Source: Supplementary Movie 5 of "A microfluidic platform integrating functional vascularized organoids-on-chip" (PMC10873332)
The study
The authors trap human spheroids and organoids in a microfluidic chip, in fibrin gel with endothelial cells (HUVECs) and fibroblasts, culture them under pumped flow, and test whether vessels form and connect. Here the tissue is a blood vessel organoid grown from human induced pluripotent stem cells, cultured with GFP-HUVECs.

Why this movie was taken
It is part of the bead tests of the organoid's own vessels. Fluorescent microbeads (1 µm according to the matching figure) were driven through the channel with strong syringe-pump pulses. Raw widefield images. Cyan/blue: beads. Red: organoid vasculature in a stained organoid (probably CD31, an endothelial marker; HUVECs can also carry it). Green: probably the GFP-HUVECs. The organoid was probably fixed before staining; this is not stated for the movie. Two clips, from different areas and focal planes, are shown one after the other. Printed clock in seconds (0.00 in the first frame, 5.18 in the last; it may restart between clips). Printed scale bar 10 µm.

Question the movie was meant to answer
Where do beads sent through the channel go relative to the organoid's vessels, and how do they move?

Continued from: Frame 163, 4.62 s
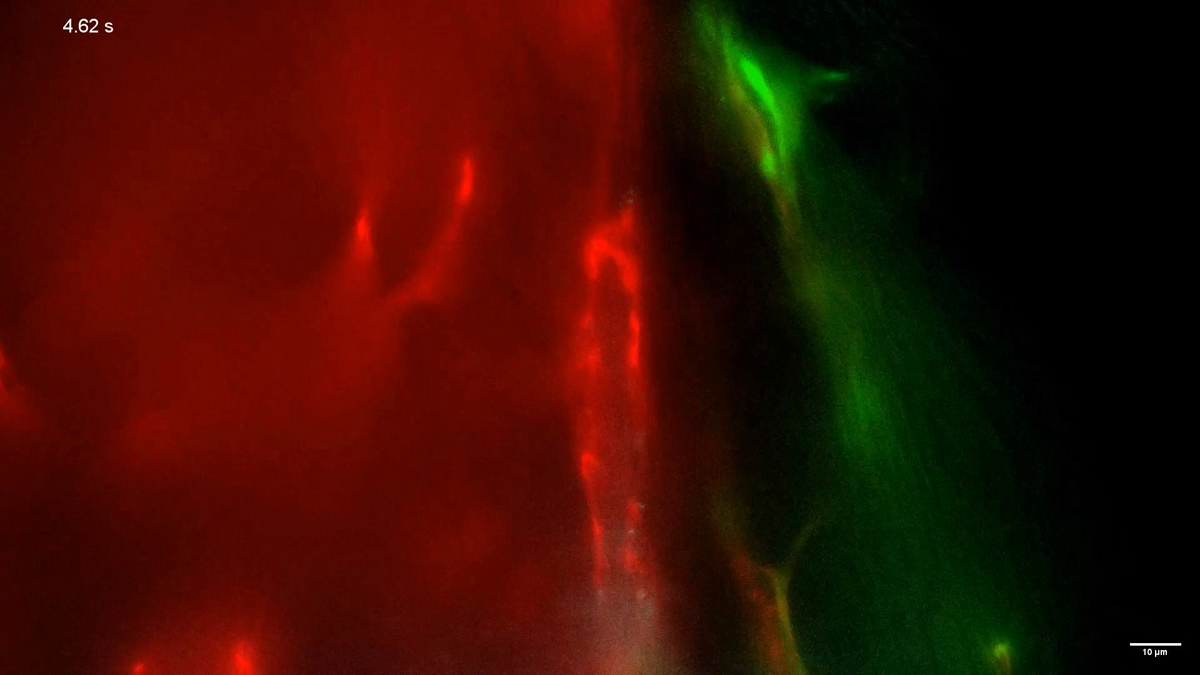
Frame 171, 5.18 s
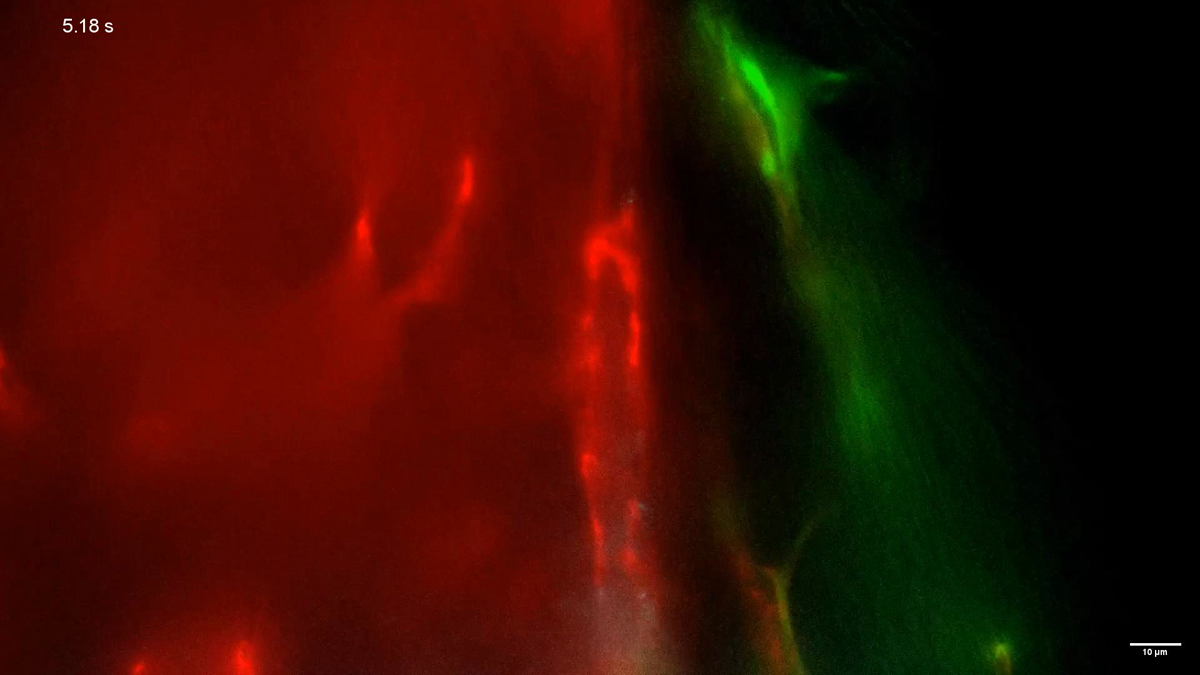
The edge vessel ends the movie with a slow, steady flow and no visible pressure pulse: the endothelium stays still while beads keep moving toward the arch. The faint bead that entered at 4.48 s climbs about 14 µm between 4.62 and 5.11 s, near 30 µm/s, close to the outward wall. It passes the lodged speck there without sticking, then blurs and fades. A more defocused bead follows about 10 µm or more behind at a similar speed from 4.76 s. Strong pulses are therefore not needed to move beads here. A small residual pressure, or slow release of stored pressure, probably drives them. The specks on the outward-facing wall and beyond the arch stay in place as this flow goes by, which supports their being lodged. The bead haze at the lower end persists.

Across both regions, beads moved along tracks bounded by organoid endothelium, the best evidence here that parts of these vessels have open lumens. Widefield depth blur means that beads passing above or below them are not fully excluded. In the first region beads also moved briefly between GFP-bearing walls, but none was followed from there into the organoid, so the HUVEC connection and the beads' entry route remain unshown, as does the fate of flow at the arch.

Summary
A pump pulse pushes fluid through whatever lumens are open, and beads reveal that flow while the soft gel and tissue are strained. In the first region, a bead ran about 40 µm up the descending endothelial branch between 0.42 and 0.63 s, and another entered at 2.24 s, paused, and was shifted by the next pulse. More beads arrived from 3.43 s. A clump then climbed from 4.62 s, peaking near 180 µm/s, paused at 5.11–5.32 s, and reached the upper junction by 5.67 s with the following pulse. The junction stayed bead-bright to 6.65 s. Other beads passed along the loop's far wall toward the apex, and two moved between GFP-bearing walls at 4.97–5.04 and 5.39–5.46 s.

In the second region, after the clock restarted, beads travelled up a capillary-width vessel at about 20–110 µm/s between pulses and apparently 300–400 µm/s during one, at 0.49–1.26 s, 3.57–4.13 s and 4.48–5.18 s. Other beads stayed lodged on or near vessel walls, while the endothelium shifted 1–1.5 µm elastically with each pulse. The vessels did not visibly remodel, as expected over seconds, especially if the tissue is fixed.

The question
The movie answers this partly. Beads move along tracks bounded by organoid endothelium, mostly in bursts when a pulse displaces the tissue. They pause or slip back between pulses in the descending branch, but keep advancing slowly in the edge vessel. Some remain lodged, such as the corner bead visible from 0.00 to 6.65 s. This makes open lumens probable, but widefield blur cannot exclude beads passing above or below. The fastest beads jump 20–30 µm between images, so their identity and speed are less certain. Beads do move inside a GFP-bearing tube toward the organoid, yet none is followed from it, or from the channel, into organoid endothelium. Entry route, HUVEC connection and exit remain unshown.

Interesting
First, beads collect at the descending branch's upper junction: the clump is followed into it at 5.67 s, and the signal stays well above that at 0.00 s. The lumen may narrow, turn or end there. I am fairly confident beads stop there, less so why. Confocal stacks before and after pulses, with different bead sizes, would test it.

Second, a thin strand seems to run from a GFP-bearing, stained cell toward the organoid loop throughout the first region. It could be a sprout, a regressing bridge or an early connection. Confidence is low because depths overlap. Confocal imaging with lumen and basement-membrane markers would help, as would live imaging of unfixed cultures.

Third, beads in the branch slipped back 1–4 µm at 4.20–4.55 s although the endothelium around them had already come to rest, whereas beads in the edge vessel moved forward at about 30 µm/s in a similarly quiet phase at 4.62–5.11 s. Compliant walls, gel or tubing may store pressure and release it in different directions in different vessels. I am confident about the motion, less about its cause. Synchronised pressure recording, with gels of different stiffness, would test it.

